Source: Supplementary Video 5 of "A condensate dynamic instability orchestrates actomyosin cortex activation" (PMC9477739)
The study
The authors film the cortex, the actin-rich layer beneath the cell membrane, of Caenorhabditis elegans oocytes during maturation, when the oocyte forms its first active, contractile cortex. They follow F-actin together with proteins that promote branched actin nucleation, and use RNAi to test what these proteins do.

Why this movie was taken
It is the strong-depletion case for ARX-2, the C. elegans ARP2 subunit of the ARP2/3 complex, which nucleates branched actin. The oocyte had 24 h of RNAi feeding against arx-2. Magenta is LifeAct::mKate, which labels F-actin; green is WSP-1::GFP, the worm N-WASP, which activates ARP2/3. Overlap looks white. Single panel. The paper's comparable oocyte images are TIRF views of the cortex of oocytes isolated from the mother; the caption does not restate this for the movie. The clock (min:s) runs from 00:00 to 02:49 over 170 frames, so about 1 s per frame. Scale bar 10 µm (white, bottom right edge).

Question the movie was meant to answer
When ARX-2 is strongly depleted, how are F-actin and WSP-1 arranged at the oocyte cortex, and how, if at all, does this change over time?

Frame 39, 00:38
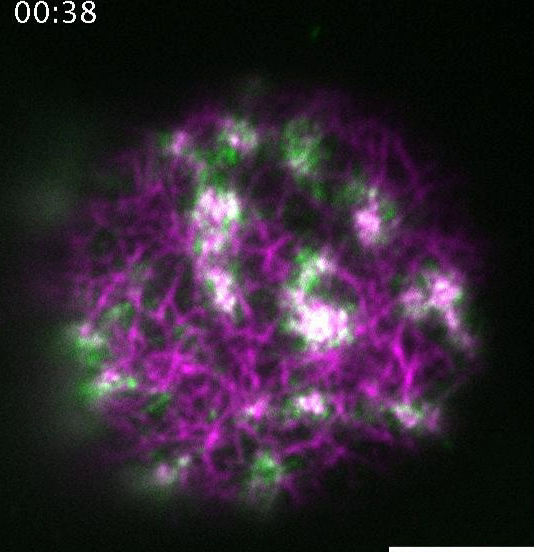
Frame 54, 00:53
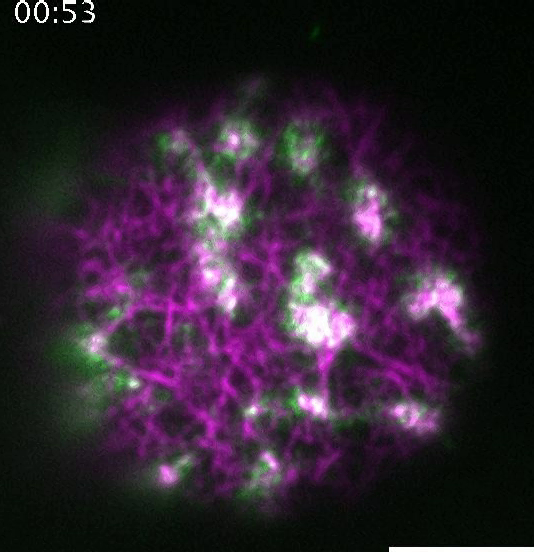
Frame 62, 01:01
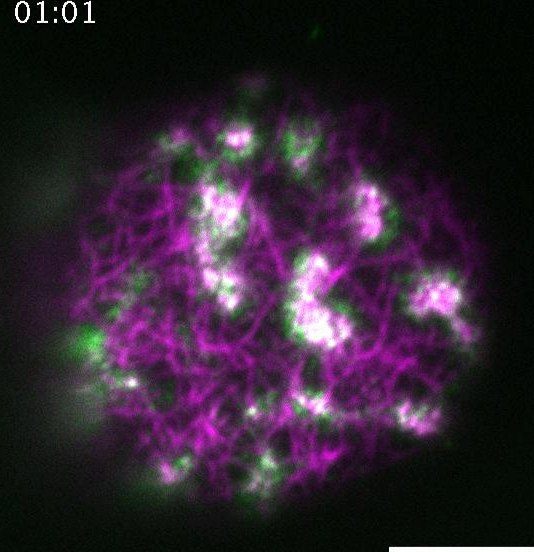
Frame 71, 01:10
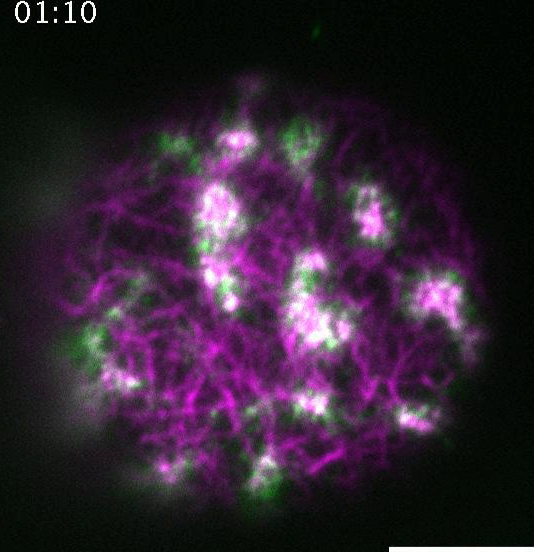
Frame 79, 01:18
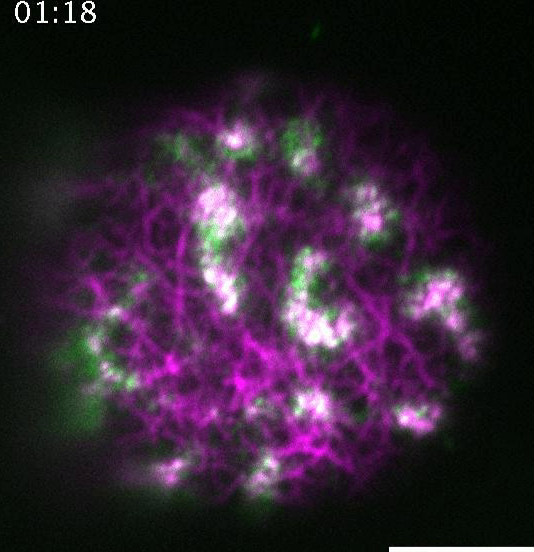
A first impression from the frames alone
Small WSP-1 sites switch on and off at fixed points for about two minutes. Seen: the site left of the small patch is visible, strongly or weakly, at what looks like the same point in sampled frames from about 00:38 to 02:49. In the close-ups its position differs by only a fraction of a micrometre by eye, although its actin content swings, its WSP-1 fades and returns, and the mesh around it is rebuilt many times. A grain on the inner side of the left-margin patch likewise keeps its place from about 00:18 to 01:36, alternating between actin-rich and actin-poor. Inference: the site outlasts the visible accumulation, so something beneath it, such as a lipid domain, a membrane-bound adaptor or residual sub-threshold WSP-1, may mark it. Persistence of the place would then be separable from persistence of the protein. The notes mention renewal at one spot late in the movie but not this long positional memory or the second site.

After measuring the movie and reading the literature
Fixed WSP-1 grains flicker but never vanish
In one egg cell depleted of a branched-actin factor, two small spots of the actin activator WSP-1 stay put for nearly three minutes and brighten and dim while actin comes and goes, but neither ever disappears, so they show no memory of an emptied place.

What could not be tested comes first: there is no membrane, lipid or adaptor channel, no bleaching, and only one strong-depletion movie. The cause of any fixed place is therefore untested.

With ARX-2 strongly depleted, the oocyte cortex carries long-lived WSP-1/actin patches under a restless actin mesh. The first reader proposed that two small grains switch on and off at fixed points, so that the place outlasts the protein.

The fixed position is real at 2 of 2 sites, to about 0.1 µm, with slow movement of the size of the drift of the whole pattern. So are the actin swings, nearly three times those of ordinary mesh.

The switching is not: 0 of 2 sites ever goes off. WSP-1 stays above the 99.9th percentile of a matched null in all 170 frames, and the kymographs are unbroken, brightening and dimming about five- to sixfold in contrast. Site 2 is less sharply separate late in the movie. Sparse sampling and changing magenta overlap probably made dimming look like loss (inference). With no absence at these sites there is no memory to explain. They look like small members of the persistent patch population.

The paper already reports this population. Its Extended Data Fig. 4A appears to show this very oocyte, with a kymograph line that misses both sites, and its strong-RNAi and CK-666 kymographs plot fixed streaks that wax and wane. A control condensate that fades and is rescued on the spot is plotted in Extended Data Fig. 7C.

One measurement goes against a fully ordinary reading. Fainter grains elsewhere do fall below detection. In this oocyte they returned within 30 s to the same place in 35 of 142 gaps (25%), against 9% at places matched for local brightness and leftover WSP-1; the excess over 90 sites was 0.15 (0.07-0.24). One control oocyte showed no clear excess (0.05) and one moderate oocyte a slight deficit. My earlier view that leftover protein explains this is weakened by the matching but not excluded, since faint residual is poorly measured in a compressed movie. Most gaps, 107 of 142, showed no return. The named sites were not part of this test.

So the named finding is a reported phenotype seen at small scale, misread as switching. What is left is a possible place bias of faint grains, seen in one oocyte, that would need more strongly depleted oocytes, raw images and a membrane marker.

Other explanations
Mark that outlasts WSP-1 at the named sites (lipid, adaptor): about 8%. Against: WSP-1 is never absent there in 170 frames, 2 of 2 sites. For: fainter grains elsewhere show excess return; these tests excluded the named sites, which lie inside the dilated bright-patch mask.
Membrane bump, fold or coverslip contact: about 5%, untested for lack of a membrane channel. For: the sites lie on thin arcs linking patches, one near an out-of-focus margin. Against: LifeAct swings independently of the WSP-1 band.
Debris or camera artefact: about 1%. Against: position follows the pattern's drift and composition changes; a fleck outside the cell also moves, so stage drift is not separable.
Video compression: about 1%. Intensity changes smoothly over tens of frames; the one frame-difference jump (129-130) is isolated. Mean green falls about 20% over the movie, which may be bleaching and may add to site 2's late dimming.

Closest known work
Nearest: PMC9477739 (source, opened, passages and figures). Same: persistent patches under strong arx-2 RNAi with flickering fixed streaks, and same-place rescue in a control. Differs: does not measure sub-micrometre sites or return after loss in strong depletion. Left as new: only the excess return of faint grains in one oocyte.
PMC11648614 (opened, passages): N-WASP surface condensates on bilayers, opposed by actin polymerization; PIP2 or Cdc42 bilayers recruit small puncta. Differs: in vitro, and no site-memory test in the passages read.
PMC12864879 (abstract opening only, not opened): membrane curvature starts Cdc42/FBP17/N-WASP clusters; a possible fixed mark, not tested here.

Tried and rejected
Off periods at the named sites: none; the same kind of threshold found 12 off frames at a weaker site (x152,y408), so loss is detectable. First controls for same-place return were displaced only, and seemed to show an excess in control and moderate movies (0.49 vs 0.32; 0.16 vs 0.10); with terrain matching this went (0.54 vs 0.50; 0.15 vs 0.15). I first put the strong-depletion excess down to leftover WSP-1 because residual was higher in gaps (-2.6 vs -6.0); matching residual cut the control gap but left an excess (0.25 vs 0.09), so that account is weakened, and returns were not the higher-residual gaps. Excess held farther than 18 px from patches (10 of 57 vs 0.05) and for 10-frame gaps (11 of 76 vs 0.03). Publisher correction PMC10060153 was not open.

